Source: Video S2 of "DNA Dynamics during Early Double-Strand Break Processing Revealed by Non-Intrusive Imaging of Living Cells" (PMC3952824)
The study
The authors label DNA next to a cut site on chromosome III of living budding yeast (Saccharomyces cerevisiae) and film it to study how the ends of a double-strand break are processed. The break is made by the HO endonuclease, switched on by galactose.

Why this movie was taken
It is an imaging control without a break. No galactose is added, so HO is not induced and the DNA stays uncut. INT1 is a DNA segment of about 1 kb inserted 76 bp from the HO site at the MAT locus. Fluorescent ParB1-mCherry binds it and gathers on it as a spot that marks this locus; ParB binds only double-stranded DNA. One greyscale panel shows the mCherry channel in a continuous live 2D stream (single plane, spinning-disk confocal), 50 frames. The frame interval and the length of the scale bar are not stated for this movie. The strain is probably wild type, but the caption does not say.

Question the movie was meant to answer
How does the INT1-mCherry spot behave under continuous imaging when no break is induced?

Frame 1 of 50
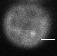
This budding yeast cell carries an intact chromosome III, and ParB1-mCherry has gathered on the INT1 segment beside the uncut HO site at MAT. In the ParB/INT system, ParB binds specific sites within INT and then recruits more ParB onto and around that DNA through weak, dynamic protein-protein contacts, so a 1 kb tag can build a visible focus without a long repeat array [PMC7205306]. Because ParB needs double-stranded DNA, resection after a break should strip it off as the DNA becomes single-stranded. Without galactose there is no HO cut and nothing to resect, so this cell tests how much the focus moves, flickers or fades through chromatin motion, ParB exchange, focal drift and bleaching alone.

At the start, the cell holds one distinct focus, well inside its edge, as expected for a single MAT locus that is unreplicated or whose sister copies lie too close to resolve. The focus is only about one and a half times as bright as the haze around it. That haze is probably unbound ParB1-mCherry, which could exchange with the bound pool, plus an unknown share of autofluorescence. The slightly dimmer central area may be a vacuole that partly excludes the protein. The nuclear boundary is unlabelled, so the locus's position within the nucleus cannot be judged. No bud is evident in this plane.

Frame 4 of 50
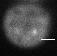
The uncut MAT locus shifts within the nucleus while keeping its ParB1-mCherry. Over three small frame-to-frame steps the focus moves by roughly half its own width or a little more, while the cell outline stays almost still, so the whole cell has not simply drifted. The likely cause is ordinary chromatin motion, as thermal and ATP-dependent forces jostle a flexible fibre. In yeast, MAT lies on the right arm of chromosome III, less than 100 kb from a centromere tethered to the spindle pole body, which limits how far it can wander. The steps run in broadly the same direction, but three are too few to indicate directed transport, and movement of the whole nucleus could contribute because its envelope is unlabelled.

The focus looks slightly weaker at frame 3 and is clear again at frame 4. Such a quick recovery fits a small focal shift or noise in a single plane, and gives no sign of lasting ParB loss.

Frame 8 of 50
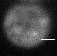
The MAT locus stays labelled while its ParB1-mCherry focus loses brightness. The decline is gradual: the focus weakens a little at each frame from 5 to 8 and ends about a third below its frame 4 strength, yet it keeps nearly the same compact width and is still the brightest point in the cell. With no HO induced, resection is not the expected cause. The haze does not dim to match, so bleaching of the whole mCherry pool is unlikely to explain the loss alone. The locus has more probably begun to move above or below the single imaging plane, because a confocal slice rejects light from outside it. Fading without clear broadening would equally fit some net loss of ParB from INT1, so that cannot be excluded.

Within the plane, the locus creeps less than half a focus width toward the nearest cell edge, with a small sideways step out and back at frame 6. That wavering suits constrained chromatin motion, although nuclear movement could add to it. Broader bright patches elsewhere in the cell are probably uneven unbound ParB or autofluorescence, since none forms a compact second focus.

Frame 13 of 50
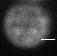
The uncut MAT locus still carries ParB1-mCherry, but its focus stays weak. Through frames 9 to 13 it is roughly a third dimmer than at the start and, in most of these frames, about a third broader, with no clear recovery; the small bright core at frames 12 and 13 is within the noise. It nevertheless remains the brightest point in the cell. Dimmer and broader together fit a locus now lying off the focal plane, although partial ParB loss and camera noise could also contribute.

The focus wavers sideways while shifting about half its width back toward the cell interior between frames 8 and 13, in several uneven steps that reverse the earlier creep toward the cell edge. The cell outline holds still, so the locus or its nucleus is moving inside the cell. The reversal favours constrained motion over directed transport, but with so little contrast its exact position is uncertain.

The broader patches keep nearly the same places and brightness over these frames, so they are probably regions of unbound ParB or autofluorescence and not a second labelled locus.

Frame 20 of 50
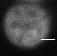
The uncut MAT locus keeps its ParB1-mCherry, though the focus is at its weakest so far. It is faint at frame 14, forms a broader patch at frame 15, brightens modestly at frame 18, then dims again at frames 19 and 20. It stays the brightest point in the cell, by less than a tenth in the faintest frames, and a blurred focus is clear when neighbouring frames are taken together. This flicker without a steady trend fits a tagged locus off the focal plane plus noise, and gives no evidence of progressive ParB loss.

Within the plane, the locus lies farthest toward the cell interior around frames 14 to 16, then drifts back about half a focus width toward the nearest cell edge by frame 20. A slow excursion and return is what confined chromatin, or a nucleus shifting slightly, would give, although some of the frame-to-frame wandering is localisation error.

Bleaching is not firmly excluded by the steady haze: if much of it is autofluorescence, bound mCherry could fade while the background changes little. In this uncut control, a weak focus therefore cannot by itself be read as resection.

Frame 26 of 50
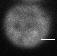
The uncut MAT locus still carries its ParB1-mCherry. The focus is faint at frame 21, gains a brighter core at frame 22, and by frames 24 and 25 stands out as a compact spot with most of its starting strength, before weakening again at frame 26. Bleached mCherry does not normally recover, so bleaching alone cannot explain the earlier fading. The likeliest account remains chromatin or nuclear motion carrying the locus in and out of the single focal plane, although rebinding of ParB from the unbound pool could also restore signal. This return to a compact spot in the same part of the cell also confirms that the weak patch seen before was the locus.

Within the plane, the locus moves somewhat less than half a focus width toward the nearest cell edge between frames 21 and 24 and has not clearly moved back by frame 26, while the cell outline holds still. It has thus regained roughly the distance from the edge it had before the inward excursion, as expected for confined motion. No second compact focus appears, so there is no sign of separated sister loci.

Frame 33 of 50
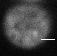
The uncut MAT locus again shows that it has kept its ParB1-mCherry. The focus has only a faint core at frame 27 and nearly merges with the haze at frame 28, its lowest contrast so far, but it is compact again at frame 29 and remains distinct through frame 33, sharpest at frames 31 and 32. This is a longer visible stretch than the brief return around frames 24 and 25, probably because the locus is staying nearer the focal plane. Loss and full return of the focus within one or two frames shows that INT1 can still hold ParB, so a single dark frame does not mean that the label has gone.

Within the plane, the locus drifts roughly a third of a focus width toward the nearest cell edge by frames 30 to 32, then partly returns at frame 33 while the cell stays still. This repeats the earlier back-and-forth, as expected for chromatin confined near a tethered centromere, though nuclear movement could contribute.

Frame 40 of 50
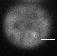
The uncut MAT locus keeps its ParB1-mCherry through two more dips and returns. The focus is distinct at frames 33 and 34, blurs at frame 35, is compact again from frame 36 to 38, fades at frame 39 and brightens at frame 40. These changes take only a frame or two, so they fit small shifts through the focal plane plus noise better than ParB leaving and reassembling on INT1. The broken, ring-like core at frame 40 is probably a compression effect and not evidence of split sister loci.

Within the plane, the locus wavers by less than half a focus width and ends near where it began, as expected for confined chromatin.

Resection in yeast runs at roughly 4 kb per hour [PMC2869328], so if this stream lasts only seconds, persistence of the focus says little about resection. It does show that the label survives continuous illumination: the cell's haze has fallen by only about 4% since the first frame.

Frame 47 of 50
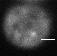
The uncut MAT locus gains brightness through this interval. Its ParB1-mCherry focus is soft at frame 41, has a small core at frames 42 and 43, is bright at 45, spreads at 46 and is compact again at 47, where it has regained about its frame 1 strength. It rises by roughly a third with only mild flicker, while the haze dims very slightly, so a brighter cell as a whole is not the cause. The locus has probably moved nearer the focal plane; recruitment of more ParB to INT1 would look the same. The single compact spot at frame 47 also supports reading the ring at frame 40 as an artefact and not split sisters.

A focus this strong so late argues against severe net bleaching. It does not prove that individual mCherry molecules escape it: in Streptomyces, a bleached ParB cluster regains part of its signal by exchange over minutes [PMC12511625], so fresh molecules could partly replace bleached ones here only if the stream is long enough.

The locus wavers by less than half a focus width, ending slightly farther from the nearest cell edge, still consistent with confined chromatin.

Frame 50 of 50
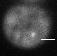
The uncut MAT locus ends the stream with its ParB1-mCherry focus at its strongest. The focus is compact and bright at frame 48 and stays so through frames 49 and 50, about 20 to 30% stronger above the haze than in frame 1, while the haze itself has lost about 5%. That continues the late rise and fits a locus now close to the focal plane, with some added ParB not excluded. Its slight elongation in the last two frames changes direction and lies next to compression texture, so it is not evidence of separating sisters. The locus wavers by less than half a focus width while the cell holds still, and ends within about a quarter of a focus width of where it started.

Over the whole movie, the label fades and returns without lasting loss. The locus makes small jumps on top of one slow excursion toward the cell interior and back, all within about one focus width, most simply explained by confined chromatin or nuclear motion through a single focal plane. The practical lesson is that a brief disappearance does not indicate resection; after a cut, only a persistent loss, preferably checked through the cell's depth, would. Without the frame interval, the mobility cannot be turned into a diffusion rate.

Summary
In this yeast cell, ParB1-mCherry binds the double-stranded INT1 segment beside the uncut HO site and probably recruits further ParB, marking MAT on chromosome III with one focus. The focus is distinct at frame 1, weakens gradually from frame 5, and through frames 9-23 stays roughly a third weaker and usually broader, though still the brightest point in the cell. It returns at frames 24-25, dips at frames 26-28, and is distinct again at frames 29-34. Brief dips at frames 35 and 39 are followed by recovery, and from about frame 41 it strengthens until frames 48-50, when it is stronger than at the start. The locus wanders within about one focus width while the cell stays still, including a slow excursion toward the cell interior around frames 9-16 and back by about frame 24. This is expected for chromatin confined near a tethered centromere, though nuclear motion may contribute. Motion through the single focal plane most simply explains the fading; ParB exchange and noise could add to it. The label shows no lasting loss or severe net bleaching; the cell's haze falls by only about 5%. Real times are unknown because the frame interval is not given.

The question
Without an induced break, the INT1-mCherry spot persists through continuous imaging, fades and recovers, and moves back and forth without net travel. The movie answers this partly. Frames 1 and 50 show the focus in nearly the same place, stronger at the end, and frames 24-25, 29-34 and 41-50 show it recovering. Its squared displacement grows much more slowly than the number of frames between positions, as confinement predicts, but this is one short track. Frames 9-23 and frame 28 are the weak part, because contrast is low and position less certain. One plane cannot separate axial motion from ParB turnover, and without the interval or scale-bar length the mobility cannot be measured. One cell with no cut counterpart here also cannot show how uncut and cut loci differ.

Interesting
First, the focus is weak and broad for a long early stretch and strongest at the end, and the weak stretch overlaps the excursion toward the cell interior. The locus or nucleus may have moved out of the focal plane and back, or bound ParB may have fluctuated. I favour the first, with moderate confidence. Fast z-stacks with a second marker nearby, plus photobleaching of the focus, would separate them.

Second, the locus stays beside the dim central area, possibly a vacuole. A neighbouring vacuole might limit nuclear movement, but this is a guess with low confidence. Vacuole and nuclear-envelope markers, with tracking relative to the nucleus, would test it.

Third, the broad patches away from the focus change slowly. The one at the cell edge on the side of the focus fades by several percent, one at the opposite edge brightens by about a tenth, and the dim area deepens. Unbound ParB or autofluorescent cytoplasm may be shifting around organelles, or the focal plane may be drifting slowly, which would also alter the focus; the movie cannot tell these apart. They are very unlikely to be second loci, since none is compact. Imaging cells without ParB1-mCherry, and cells with it but lacking INT1, would identify the signal.

